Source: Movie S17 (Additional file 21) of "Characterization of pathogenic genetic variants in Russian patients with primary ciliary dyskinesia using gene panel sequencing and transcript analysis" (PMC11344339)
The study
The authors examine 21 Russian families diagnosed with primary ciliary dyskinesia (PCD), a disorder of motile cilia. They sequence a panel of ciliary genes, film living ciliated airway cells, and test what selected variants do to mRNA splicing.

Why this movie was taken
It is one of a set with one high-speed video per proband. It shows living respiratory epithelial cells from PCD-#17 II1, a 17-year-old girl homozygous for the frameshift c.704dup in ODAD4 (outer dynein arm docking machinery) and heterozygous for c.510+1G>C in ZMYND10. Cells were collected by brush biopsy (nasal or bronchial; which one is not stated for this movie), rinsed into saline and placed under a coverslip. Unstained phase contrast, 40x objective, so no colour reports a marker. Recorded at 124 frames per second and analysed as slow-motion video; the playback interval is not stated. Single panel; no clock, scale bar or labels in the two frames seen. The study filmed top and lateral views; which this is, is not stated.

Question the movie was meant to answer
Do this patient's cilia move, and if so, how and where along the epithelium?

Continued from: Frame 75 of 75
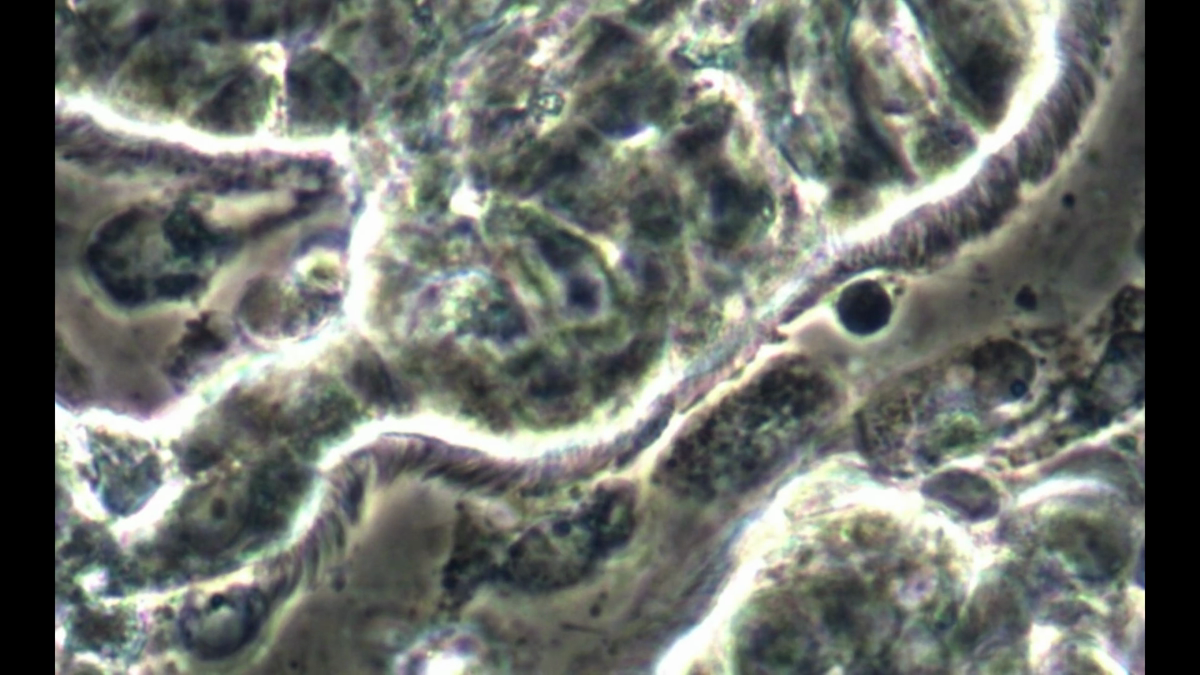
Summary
Airway cilia normally bend as dynein arms slide neighbouring microtubule doublets. Outer arms, docked partly through ODAD4, supply most of the power, and coordinated strokes move mucus. This patient's multiciliated cells have built cilia, which fringe two epithelial folds as palisades and, at the concave bend, as curved, tapered tufts.

If the 75 frames are successive at 124 per second, the movie lasts about 0.6 s, enough for roughly five to nine healthy beats at 8–15 Hz. That assumption is reasonable: in the same series, beating cilia of PCD-#16 and PCD-#06 complete a cycle in about 12 and 18 frames, or roughly 10 and 7 Hz at this rate. From frame 1 through frame 21 (about 160 ms), frame 51 (about 400 ms) and frame 75 (about 600 ms), the cilia kept their lean, gaps and outlines. They moved only with the cell bodies, in a shared shift of about one percent of a cilium's length. No stroke or wave appeared, and neighbouring rounded cells were not pushed. Small particles between the folds also stayed in place, so they are probably held in mucus or stuck and say little about flow. The inner arms alone probably could not sustain bending, but the movie cannot show dynein arms.

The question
No, the cilia do not visibly beat at any ciliated site in view: the bend, the main strip or the second fold. The movie answers clearly for visible beating during this recording. The fringes change no more than the cell bodies behind them, whereas in the beating patients the fringe changes many times more than the cells. It answers only partly whether motility is wholly absent, because the image renews only about every three or four frames, so fine, brief flicker could be missed, as could pauses longer than about 0.6 s. Other patients with ODAD4 loss have largely static cilia with occasional twitching (PMC12468610). The movie does not establish the cause: failed outer-arm docking after ODAD4 loss fits best, but ATP loss or sampling damage would look similar.

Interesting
1. The cilia rest curved in tufts at the bend but more evenly elsewhere. This could reflect axonemes stalled bent, cilia stuck together, or misaligned basal bodies. The pattern is clear, its cause uncertain. Electron microscopy of basal feet, and imaging after washing off mucus, could separate these.

2. The apical margin joining the two folds seems to lack a fringe in every frame. It may carry non-ciliated cells, have lost its cilia, or hold them out of focus. Confidence is low to moderate. Focus stacks and acetylated tubulin staining with secretory-cell markers would test this.

3. Large granular or vacuolated cells sit beside the fringe, and small particles, one rod-shaped, rest between the folds without visible Brownian motion, while specks in the PCD-#06 and PCD-#18 movies travel widely. The cells might be leukocytes, suggesting inflammation from poor clearance, or shed epithelial cells; the particles might be bacteria or debris caught in uncleared mucus, or simply stuck to the glass. Confidence is low. CD45, epithelial and mucin staining, Gram staining and culture could identify them, and added beads would show whether the fluid there is gel-like.

